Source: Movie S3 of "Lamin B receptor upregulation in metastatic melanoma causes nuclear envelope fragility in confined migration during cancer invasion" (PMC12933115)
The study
The authors squeeze cultured benign and malignant human cells to a fixed height in a confinement device, image them live, and test how the levels of particular nuclear envelope proteins affect the envelope's integrity.

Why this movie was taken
It tests extra lamin B receptor (LBR), an inner nuclear membrane protein, in non-malignant cells. Both panels show immortalized human melanocytes expressing GFP-cGas (green), a soluble cytosolic probe that binds double-stranded DNA if chromatin becomes exposed to the cytoplasm. Left: mCherry-NLS, a soluble nucleoplasmic marker. Right: mCherry-LBR, the added protein itself, which can label the nuclear envelope and ER. mCherry is shown in inverted grayscale (darker means more signal). Confocal images before and after confinement to 3 µm; "Confined" is printed once the cell is squeezed. The clock runs from 0 to 59 min over 59 frames, about 1 min per frame, although the caption gives 120 s. Arrowheads are the authors' marks. Scale bar 10 µm.

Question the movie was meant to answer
Does adding LBR to benign melanocytes change how the nuclear envelope responds to confinement?

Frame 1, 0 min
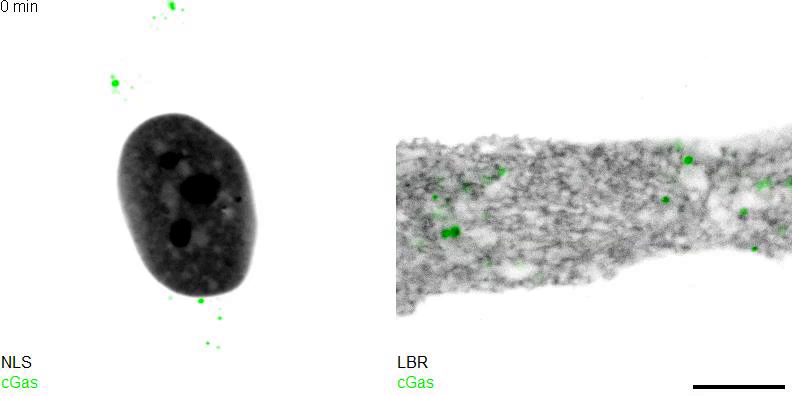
The nuclear envelope separates the genome from the cytoplasm with two membranes, continuous with the ER, supported by the lamina and crossed by pores. LBR spans the inner membrane, binding lamin B and heterochromatin on its nucleoplasmic side, while its transmembrane domain has sterol reductase activity. Squeezing a cell to 3 µm should flatten the nucleus and raise envelope tension, so the experiment asks whether extra LBR changes what happens when the envelope is stretched: blebbing, rupture and exposure of chromatin to cGAS.

Neither cell is confined yet. The control melanocyte has a sealed nucleus: import keeps mCherry-NLS inside a smooth, oval outline about 15 by 20 µm, with no visible cytoplasmic signal and no blebs. The reporter is densest in a few large bodies, almost certainly nucleoli, where basic NLS tags often accumulate. cGAS forms only scattered puncta outside the nucleus, without a patch on chromatin; these are possibly aggregates, vesicles or stray cytosolic DNA, and give the baseline for later foci.

In the other cell, mCherry-LBR fills a fine meshwork through the elongated cell body, consistent with overexpressed protein occupying the ER. No nuclear rim is distinguishable, probably because the focal plane misses the nuclear midsection, so the state of its envelope cannot yet be judged.

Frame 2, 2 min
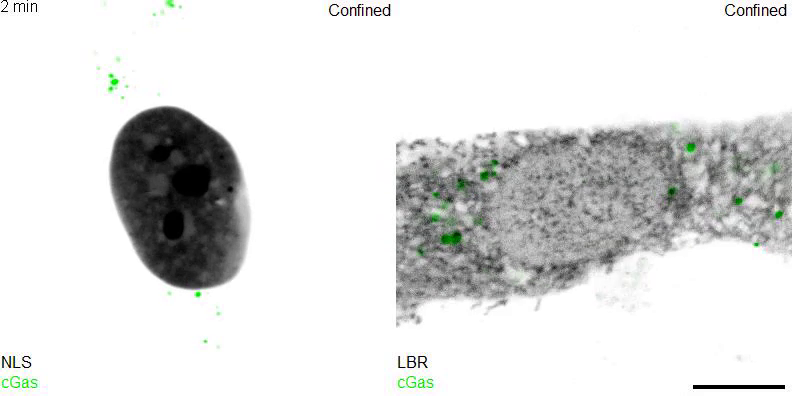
Both melanocytes are now confined, and neither nuclear envelope shows rupture. The control nucleus has taken the load with little spreading: its outline is still about 15 by 20 µm, so it was probably already quite flat. Its envelope still keeps mCherry-NLS out of the cytoplasm, and no cGAS has gathered on chromatin. The pale margin along one flank has become a sharper shelf. This may be a thinner part of the nucleus or an early, shallow bulge; a leak would put reporter into the cytoplasm or cGAS at the spot, and neither is visible.

In the LBR cell the nucleus now appears as a paler, finely speckled oval about 19 µm long, framed by denser ER. The even speckle without a dark rim suggests a grazing view of LBR in the envelope's flattened surface, supporting the earlier focal-plane explanation. The cGAS puncta remain mostly outside it; the one at its edge was there before squeezing, so it does not indicate a new rupture.

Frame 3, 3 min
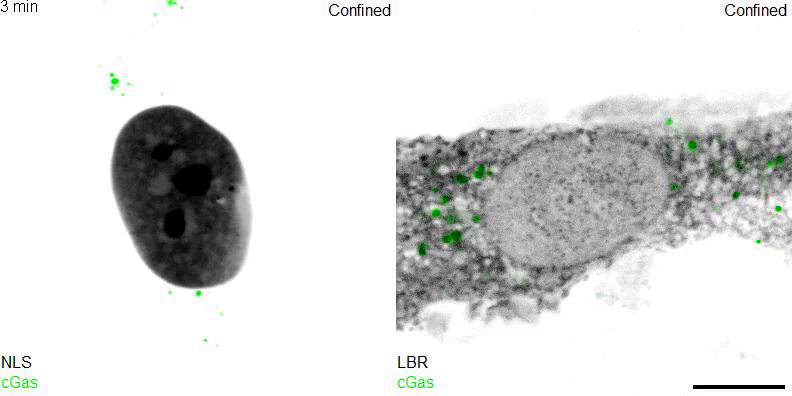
The LBR cell is still settling under the load, and its nuclear envelope is holding. Its nucleus now has a smooth oval contour about 20 by 15 µm, only slightly longer than before, with a thin LBR rim along parts of the edge and fewer, sparser speckles across its face. Flattening probably smoothed the envelope and spread its surface, although a small shift of focal plane from the surface toward the midsection would look much the same. No bulge breaks the contour, and the cGAS foci beside it sit in the cytoplasm where puncta already were, so chromatin shows no sign of exposure.

The cell body responds more visibly: pale, LBR-poor bulges and sheets now extend from both long edges. They are probably blebs or thin lamellae filled by displaced cytoplasm, into which little ER has yet entered.

The control nucleus is essentially unchanged. It retains its NLS reporter, and its pale flank has not grown, which favours a thinner region over an expanding bleb.

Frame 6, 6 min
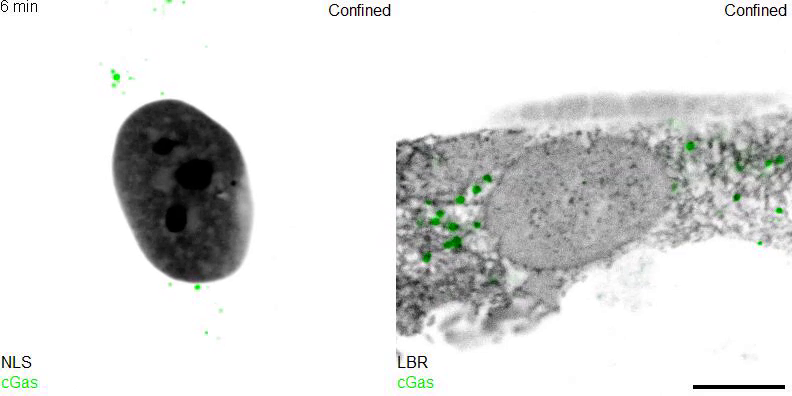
The LBR cell is adapting mainly in its cytoplasm and at its edge, while its nuclear envelope stays intact. The nucleus keeps its smooth oval contour and has stopped visibly spreading, so the early change in shape seems to have levelled off. Along the upper edge, the patchy protrusions joined by about 5 min into a continuous, scalloped band with even, moderate LBR signal. Neighbouring blebs or a lamella have probably filled with cytoplasm, with some LBR-bearing ER following. Beside the nucleus, the coarse ER mesh gives way to smoother LBR patches, possibly flattened ER sheets; the nuclear rim still separates them from the nucleus, arguing against herniation.

The cGAS puncta at one nuclear end shift only slightly and stay in LBR-poor pockets outside the rim. A tiny cGAS dot over the nuclear face, already present at 3 min, does not grow, so it probably lies above or below the nucleus.

The control nucleus still retains its NLS reporter, and its pale flank has softened, further weakening the bleb interpretation.

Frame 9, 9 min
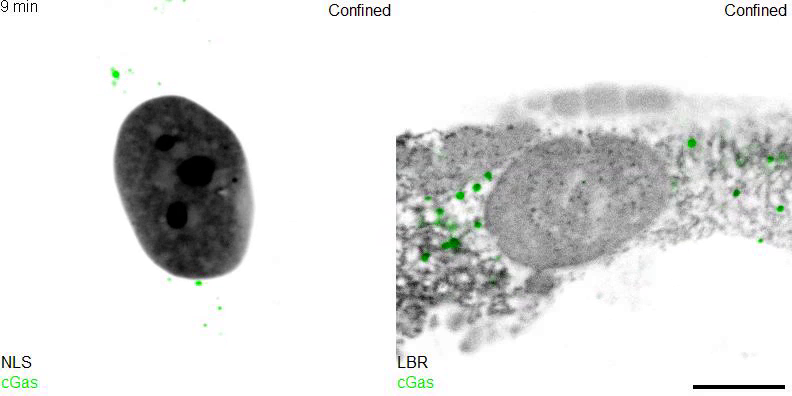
The LBR cell keeps remodelling its ER and cell edge around an envelope that shows no sign of opening. Below the nucleus, the broad, smooth LBR patch shrinks over these three minutes to a compact knob about 3 µm wide that touches the nuclear edge. Because it derives from a patch that lay outside the rim, it is probably an ER sheet retracting or folding up. A small envelope bulge is harder to exclude now that the two touch, but the knob gathers no cGAS, so there is no evidence of exposed chromatin in it. The similar patch at the upper flank persists.

The nucleus keeps its oval contour and nearly its size. Pale streaks now show more clearly across the centre of its face. LBR may be starting to thin out of the flattened membrane there, or the focal plane may have moved slightly off the envelope surface; without cGAS at the streaks, neither reading implies a hole.

The scalloped upper band separates into distinct rounded lobes while its far end fades, which favours blebs over a continuous lamella.

The control nucleus is unchanged and still retains its NLS reporter.

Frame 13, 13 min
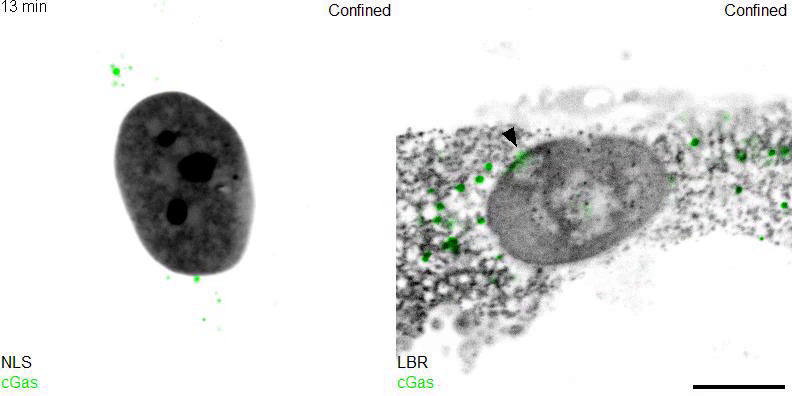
The LBR cell's nuclear envelope has probably ruptured, and the rest of the cell changes in the same few minutes. By 11 min a faint cGAS patch appears at one nuclear edge, where none was visible at 10 min, and it strengthens and spreads inward to about 3 µm by 13 min (arrowhead). This growing signal differs from the compact cytoplasmic puncta and fits cGAS entering through a gap and binding exposed DNA. A weaker cGAS haze near the nuclear centre may mark a second opening above or below.

Both sites become LBR-poor while denser LBR gathers around them, as if membrane withdraws from a gap or folds beside it. The central area grows from the pale streaks seen at 9 min, so those were probably early LBR loss and not only focus. The nucleus narrows from about 14 to 13.5 µm, as expected if it loses contents or tension; no bleb precedes the breach.

The upper-edge lobes collapse between 10 and 11 min, and the ER, including the smooth upper patch, breaks into separate dots. Wider membrane injury is therefore a possible cause, or a consequence, of the rupture.

The control nucleus retains its NLS reporter without cGAS.

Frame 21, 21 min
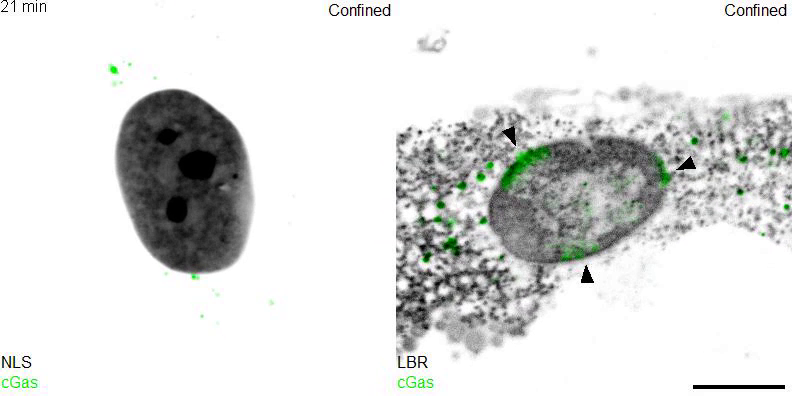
The LBR cell's nuclear envelope is failing at several separate places, and this strengthens the rupture reading. cGAS at the first site extends along the rim into a dense crescent about 7 µm long. A second site on the lower edge is detectable by about 16 min, and a third at the opposite nuclear end is clear by 17 min; both keep brightening. The cGAS stays near each entry point instead of filling the nucleus, as expected if it binds DNA tightly as it enters. Continued gain suggests that cytosolic cGAS still has access, although this cell has no NLS reporter to show leakage or resealing.

The LBR-poor area widens into a mottled field reaching the lower site, with fine cGAS spread through it, while the remaining rim becomes denser than the face. Envelope membrane is probably becoming perforated on the flat surface and drawing back toward the edge, although LBR alone might be redistributing. The nucleus narrows slightly further, to about 13 µm, then holds; its outline stays oval without a bleb, so the DNA appears to be exposed in place, not pushed out.

The ER around it remains a field of separate dots.

The control nucleus still retains its NLS reporter, without cGAS on chromatin.

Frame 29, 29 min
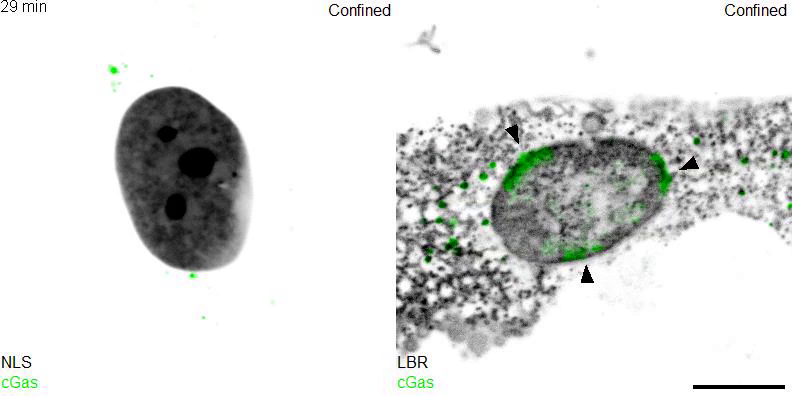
The LBR cell's nuclear envelope has moved from opening at new sites to cGAS gain at existing ones. The far-end patch roughly doubles and the lower one nearly does, lengthening from about 4.6 to 7 µm, while the first crescent brightens by about a quarter and barely advances. The patches stay in place, consistent with cGAS held tightly on local chromatin. Their continued gain suggests that some cytosolic cGAS still gets in; resealing of individual gaps cannot be judged.

LBR keeps leaving the flat nuclear face: the mottled field spreads into the smooth areas at its sides, while the rim thickens and grows denser. Membrane, or LBR within it, is therefore still being redistributed toward the edge, although the outline stays oval and no chromatin herniates. At the upper cell edge, thin, wavy LBR-bearing folds replace the pale lobes, probably as blebs retract or collapse. A round, LBR-bounded body about 2 µm wide forms just above the upper nuclear rim.

The control nucleus's flank pales again over a broader area, much as it did just after squeezing. That suggests local thinning or tilt that can come and go; no NLS reporter appears in the cytoplasm and no cGAS gathers there, so rupture remains unlikely.

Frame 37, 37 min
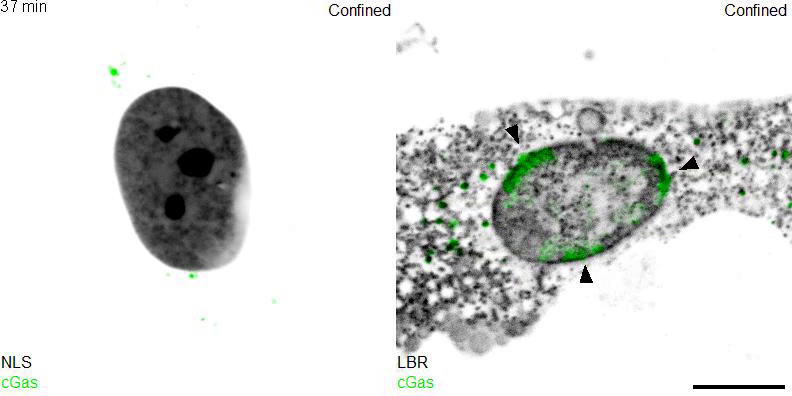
The LBR cell's nuclear envelope is in a slower phase, but it has probably opened at one more place. From about 33 min a thin, faint strip of cGAS lies along the upper rim, between the first crescent and the patch at the far nuclear end, and it persists through 37 min. I earlier said that new openings had given way to gain at existing sites, but this strip suggests weak points can still fail. It might instead be cGAS entering through an existing gap and reaching nearby DNA under the rim.

The three marked patches stay in place and gain more slowly: the lower and far-end patches by a fifth to a quarter, the crescent by less than a tenth. Accessible DNA near each gap may be approaching saturation, or the cytosolic cGAS supply may be running low; resealing would look similar.

LBR continues to gather in the rim, now about one and a half times as dense as the face, and little smooth LBR remains on the flat surface. The envelope is therefore not visibly recovering, though its oval outline persists without herniation.

The control nucleus retains its NLS reporter and gathers no cGAS.

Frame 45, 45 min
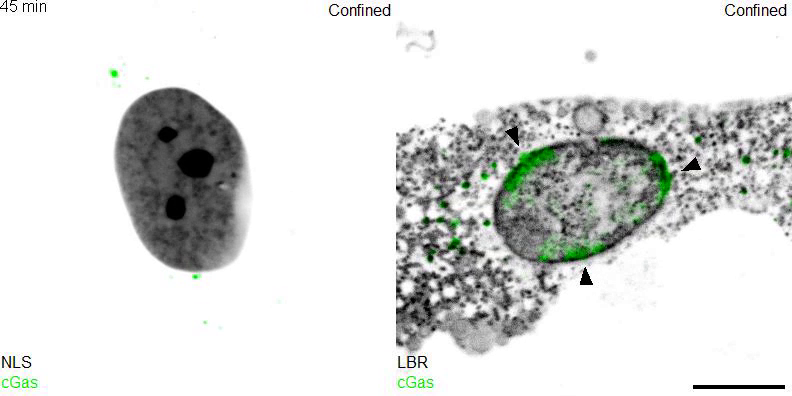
The LBR cell's ruptured envelope is changing only slowly, neither visibly recovering nor failing widely. The crescent and far-end cGAS patches gain only 6–7% and the lower one about 15%, with almost no lengthening, as expected if cGAS stays tightly bound to nearby DNA. This near-plateau still cannot separate resealed gaps from saturated DNA or depleted cytosolic cGAS. The thin strip on the upper rim is the exception: its signal about doubles and it grows denser, so cGAS is still reaching DNA there, and this favours a real late site over noise.

Beside that strip, the round, LBR-bounded body swells from about 3 to 3.5 µm. It is probably a vacuole or dilated ER taking up fluid. It sits above a pale notch in the LBR rim, but that notch was already present just after squeezing, so the body did not create it; it may be a fold or groove in the envelope. No cGAS collects in the notch, so it is not clearly a breach.

LBR remains sparse and patchy on the face and dense in the rim, so lost membrane has not visibly returned.

The control nucleus still holds its NLS reporter and gathers no cGAS under the same load.

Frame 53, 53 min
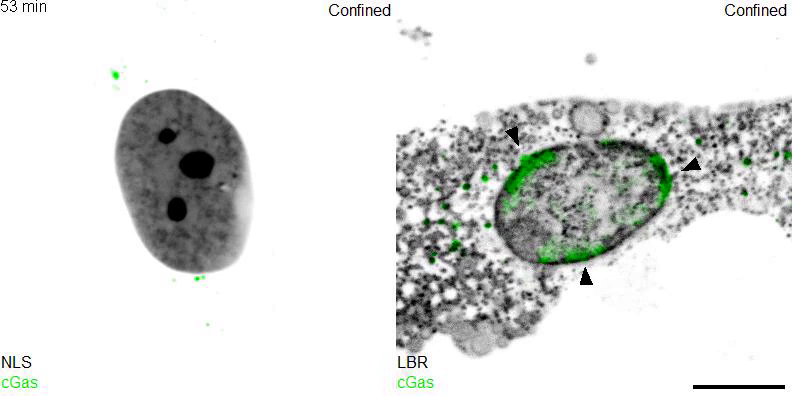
The LBR cell's ruptured envelope has settled into a largely stable, damaged state, but cGAS is still being gained at its youngest site. The three marked cGAS patches change by only about 5% over these eight minutes and no new patch appears, whereas the upper-rim strip gains roughly 40% and lengthens slightly, to just over 2 µm. Cytosolic cGAS is therefore not exhausted, which makes saturation or resealing likelier than supply as the reason the older patches have levelled off; tight binding would preserve those patches either way.

The LBR-poor face and its lacy cGAS also persist. If gaps have resealed, repair has neither visibly restored LBR to this area nor released cGAS from the DNA.

The round, LBR-bounded body beside the upper rim swells to about 4 µm, fitting a vacuole or dilated ER taking up fluid. The notch below it still collects no cGAS.

The control nucleus retains its NLS reporter and its pale flank does not grow. A second small cGAS dot joins the one beyond its lower pole, but both lie outside the nucleus, so chromatin still shows no exposure.

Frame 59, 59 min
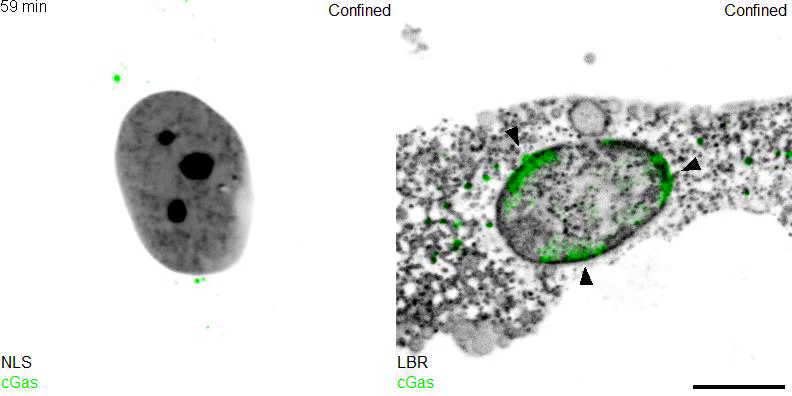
Both nuclear envelopes end the hour much as they stood at 53 min: the LBR cell's breached, the control's sealed. In the LBR cell, the three marked cGAS patches and the LBR-poor face persist without a new site, so tightly bound cGAS preserves the record of rupture whether or not the gaps have resealed. The upper-rim strip brightens by about a fifth without lengthening, so a little cGAS probably still reaches DNA there. The round body beside it stays about 4 µm wide, so its swelling has nearly stopped.

The control nucleus still retains its NLS reporter, and its cGAS dots remain outside.

In this pair, the melanocyte with added LBR ruptured about 11 min into the recording under a load the control withstood, as expected if excess LBR weakens the envelope. Possible causes include altered lamina or chromatin tethering, or altered membrane composition; the movie cannot distinguish them. One cell per condition also cannot exclude differences in cell shape, initial tension or general membrane-protein overload. Nor can it exclude wider cell injury, since the cell edge collapsed and the ER broke up around the time of rupture.

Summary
The nuclear envelope keeps DNA away from cytosolic cGAS, so cGAS patches on a nucleus report where that barrier has opened. Both melanocytes were confined by 2 min. The control nucleus kept its area (about 240 µm²) and NLS reporter and gathered no cGAS through 59 min. In the LBR cell, the cell edge bulged and the ER remodelled first. Between about 10 and 13 min the edge lobes collapsed, the ER broke into dots, the nucleus narrowed, and cGAS appeared at one nuclear edge (11 min). A second site followed by 16 min, a third by 17 min and a fainter strip from about 33 min. Gain at the marked patches slowed strongly after about 37 min, while the strip kept rising to the end. LBR left the flat nuclear face and concentrated in the rim, but no chromatin herniated. The near-plateau could mean resealing or saturated DNA; cGAS depletion is less likely because the strip still gained. Without a soluble nuclear reporter in this cell, these cannot be separated.

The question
Partly. In this pair, added LBR accompanied failure of the envelope under confinement: the LBR nucleus gained cGAS at several rim sites, while the control gained none. At 6 min both nuclei lacked cGAS patches; 11–21 min shows the breaches developing, and 37 and 59 min show them persisting beside a sealed control. This supports excess LBR weakening the envelope, but does not prove it or identify a mechanism. There is one cell per condition, the cells differ in shape, and NLS is not a membrane-protein control. The control is also the same recording shown as the benign melanocyte in the study's Movie S1, so it need not have been imaged alongside the LBR cell. General cell injury is another possible cause. More cells, matched cGAS levels, a viability marker and expression of another inner-membrane protein would be needed.

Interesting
1. The LBR-labelled ER changes from a mesh at 6 min to mostly separate dots by 13 min, just as the cell edge collapses and the nucleus ruptures. In Movie S5, a melanoma cell given LBR ruptures yet keeps a continuous network, so rupture need not break up the ER. Raised calcium may be responsible: in neurons, a calcium ionophore breaks the ER into vesicles (PMC2668765). I am confident of the pattern, but not of true fragmentation. Test with a luminal ER marker, FRAP, calcium imaging and a membrane-integrity dye, with and without LBR.

2. cGAS concentrates along the rim, where LBR also gathers: the rim-to-face LBR ratio rises from about 1.1 at 13 min to 1.6 by 45 min, while the face holds only lacy cGAS. In Movie S1, a melanoma nucleus instead forms blebs that later hold cGAS outside its outline. Openings may favour the strongly curved edge, or the rim may hold denser chromatin; an edge-on view could exaggerate this. Confidence is moderate. Test with z-stacks, lamin and DNA labels, and correlative electron microscopy.

3. The control's nucleoplasmic NLS signal falls by over a quarter, while its nucleoli stay dense and become rounder. The fading pauses from about 17 to 33 min and then speeds up, which simple bleaching at constant exposure would not predict; focus, display scaling or altered import could contribute. No reporter appears outside, so leakage has no direct support. Saturation may hide fading in nucleoli. Confidence in a biological cause is low. Test with unconfined controls at matched exposure, a nucleolar marker and nascent-RNA labelling.

